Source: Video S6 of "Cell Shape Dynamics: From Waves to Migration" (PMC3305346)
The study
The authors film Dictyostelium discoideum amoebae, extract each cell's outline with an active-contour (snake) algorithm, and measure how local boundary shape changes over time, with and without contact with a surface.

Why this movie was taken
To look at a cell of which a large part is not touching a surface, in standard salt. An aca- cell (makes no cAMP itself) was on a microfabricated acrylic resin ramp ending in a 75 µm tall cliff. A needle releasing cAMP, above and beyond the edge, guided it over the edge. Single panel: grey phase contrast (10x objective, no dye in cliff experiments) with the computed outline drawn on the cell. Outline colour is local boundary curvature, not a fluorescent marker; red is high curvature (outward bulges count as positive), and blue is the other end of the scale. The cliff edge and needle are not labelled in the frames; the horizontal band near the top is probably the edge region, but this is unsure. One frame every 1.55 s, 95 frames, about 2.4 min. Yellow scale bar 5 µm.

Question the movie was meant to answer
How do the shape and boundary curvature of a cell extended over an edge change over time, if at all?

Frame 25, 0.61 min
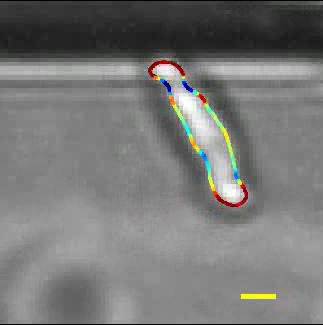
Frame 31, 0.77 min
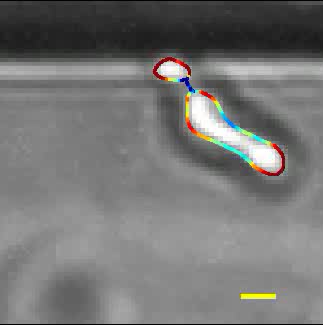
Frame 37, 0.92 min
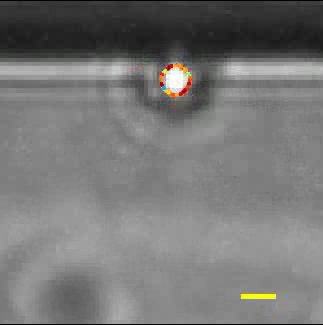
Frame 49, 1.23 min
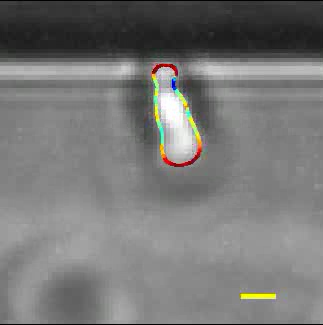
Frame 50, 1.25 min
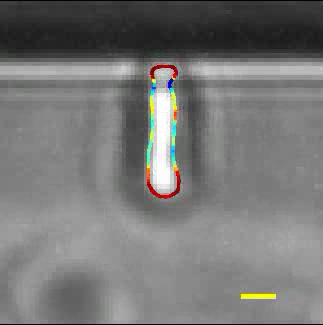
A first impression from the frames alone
A bend begun at the front moves to the anchor and rotates the body axis behind it, at nearly constant contour length. Twice the front turns first. The outer corner and the opposite indentation then move toward the waist together, the arm beyond them lengthens, and the part behind swings to match the arm. Contour length stays near 22-23 µm and the edge knob does not visibly swell. Estimated wave speeds, very roughly 30-70 µm/min, exceed the roughly 13 µm/min rearward bump speed cited in the notes. Inference: this is a travelling bending state, probably uneven cortical tension or actin on the two flanks, and not bulk material transfer at that speed. It would steer the whole hanging cell by a turn made at its tip.

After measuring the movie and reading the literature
Bend travels down a hanging amoeba's body
When an amoeba hanging by its tail turned its front sharply, in two of two turns the kink ran back along the body towards the tail within about 15 seconds and much of the body came to point the new way, which is the curvature wave and swinging the source paper itself reports.

First, what could not be shown. Whether cortex or cytoplasm travels with the bend cannot be tested in saturated phase contrast without a marker, and the proposed cause, uneven tension or actin on two flanks, is untested. A test across the movie came out mixed: of 8 swings that I delimited, the distal section turned first in 4, tied in 1, followed in 2 and could not be judged in 1; 3 of 8 had only weak bending.

What is seen is narrower. In one cell hanging by its tail, in 2 of 2 named turns, a sharp corner forms near the front and runs back along the body. It goes from 17.5 to 5.0 µm from the anchor in turn 1 and from 15 to 5 µm in turn 2, at 56 and 41 µm/min by the video's scale. Both exceed every one of 25 frame-shuffled copies, and a straight period of the same cell gives no such streak. Length is nearly constant and the knob does not swell. The middle of the body takes up the arm's direction after the distal part, but in turn 1 the region nearest the waist had already turned. The outer corner and inner dent both move rearward, though at different fitted speeds, and in turn 1 the dent fades and lags.

A similar sequence occurs in one measured non-adherent cell of s011. I cannot say it is absent in adherent cells: s007 has a body bent by more than 35° in 81 of 336 frames, and I did not measure whether those bends travel.

The source paper already has this. Figure 3C shows turn 1 with an arrow on the corner, and the text says swinging appears correlated with curvature waves reaching the surface, a simple mechanism for reorientation. It reports no travelling waves in non-adherent myosin II-null cells and leaves transport undecided. Van Haastert described rearward bumps and waving in tail-attached cells in 2011. What remains new is a centreline description of a known wave, and its stronger form, a bend that steers the whole cell, held only in part: 3 swings had weak bending and both named turns were soon undone.

Speeds need care: the 5 µm bar of Figure 3C equals about 7.9 µm by the bar in Video S6. By the figure's bar the turns run at about 36 and 26 µm/min, near the published 29 ± 3. I could not tell which bar is right. The finding is real but ordinary here, and I score it low.

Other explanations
1. Bulk transport of cortex or cytoplasm with the bend: not tested. No knob swelling argues weakly against a large bolus, but width at the bend is slightly raised in turn 1 and width features travel at similar speeds. Label did not move back with lateral projections elsewhere (PMC3770602). About 0.2; can coexist with the wave.
2. Whole-body swinging about the anchor from another cause (contraction at the waist, flow, convection), with the bend incidental: the 3 of 8 weakly bent swings and the early turning near the waist in turn 1 favour it. The still background does not exclude flow. It does not explain why the corner moves along the body. About 0.15 as cause of the swings, about 0.05 as cause of the bend.
3. Out-of-plane motion: can distort lengths and speeds. About 0.05 as sole cause.
4. Outline or video artefact: corner visible in the raw image, no near-duplicate frames, shuffle test passed. About 0.01.
5. Corner fixed in the laboratory frame: excluded for turn 1, where it moved about 13 µm.

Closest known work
PMC3305346 (opened, source), nearest: same cell, wave, and link to swinging and reorientation. Left as new: the centreline description only, and its stronger form (flanks in step, distal-first turning) did not hold throughout.
PMC3212573 (opened, Van Haastert 2011): tail-attached and swimming Dictyostelium, side bumps moving rearward at about 13 µm/min, some cells 'waving'; no link from waving to a bend in the passages read.
PMC3770602 (opened at passages): lateral projections move back while surface label does not; no whole-cell bend in those passages.
PMC12148041 (title and opening only): rearward actomyosin waves in swimming Drosophila fat body cells.
The authors' ref 31 showed this cell without curvature analysis; not found, not opened.

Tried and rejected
Fast bends versus slow bulges as two classes: fitted speeds overlap (bends 15-78, width features 28-48 µm/min), rejected. The slow and short tracks are in that range: -14.9, -15.3, -21.9, and one of -78 from 5 frames. A third bend (frames 87-95) is only weakly above shuffle (10.9 against 9.6) and not counted. My first visual statement that adherent s007 lacks a whole-body bend is withdrawn. 'Both flanks move as one' is withdrawn. Speed above 13 µm/min does not test transport. Lasting steering not supported. Correct scale bar unresolved: s011 cell areas fit the video's bar, the published mean speed fits the figure's better. Early centreline fits with edge or angle errors were replaced by a check.

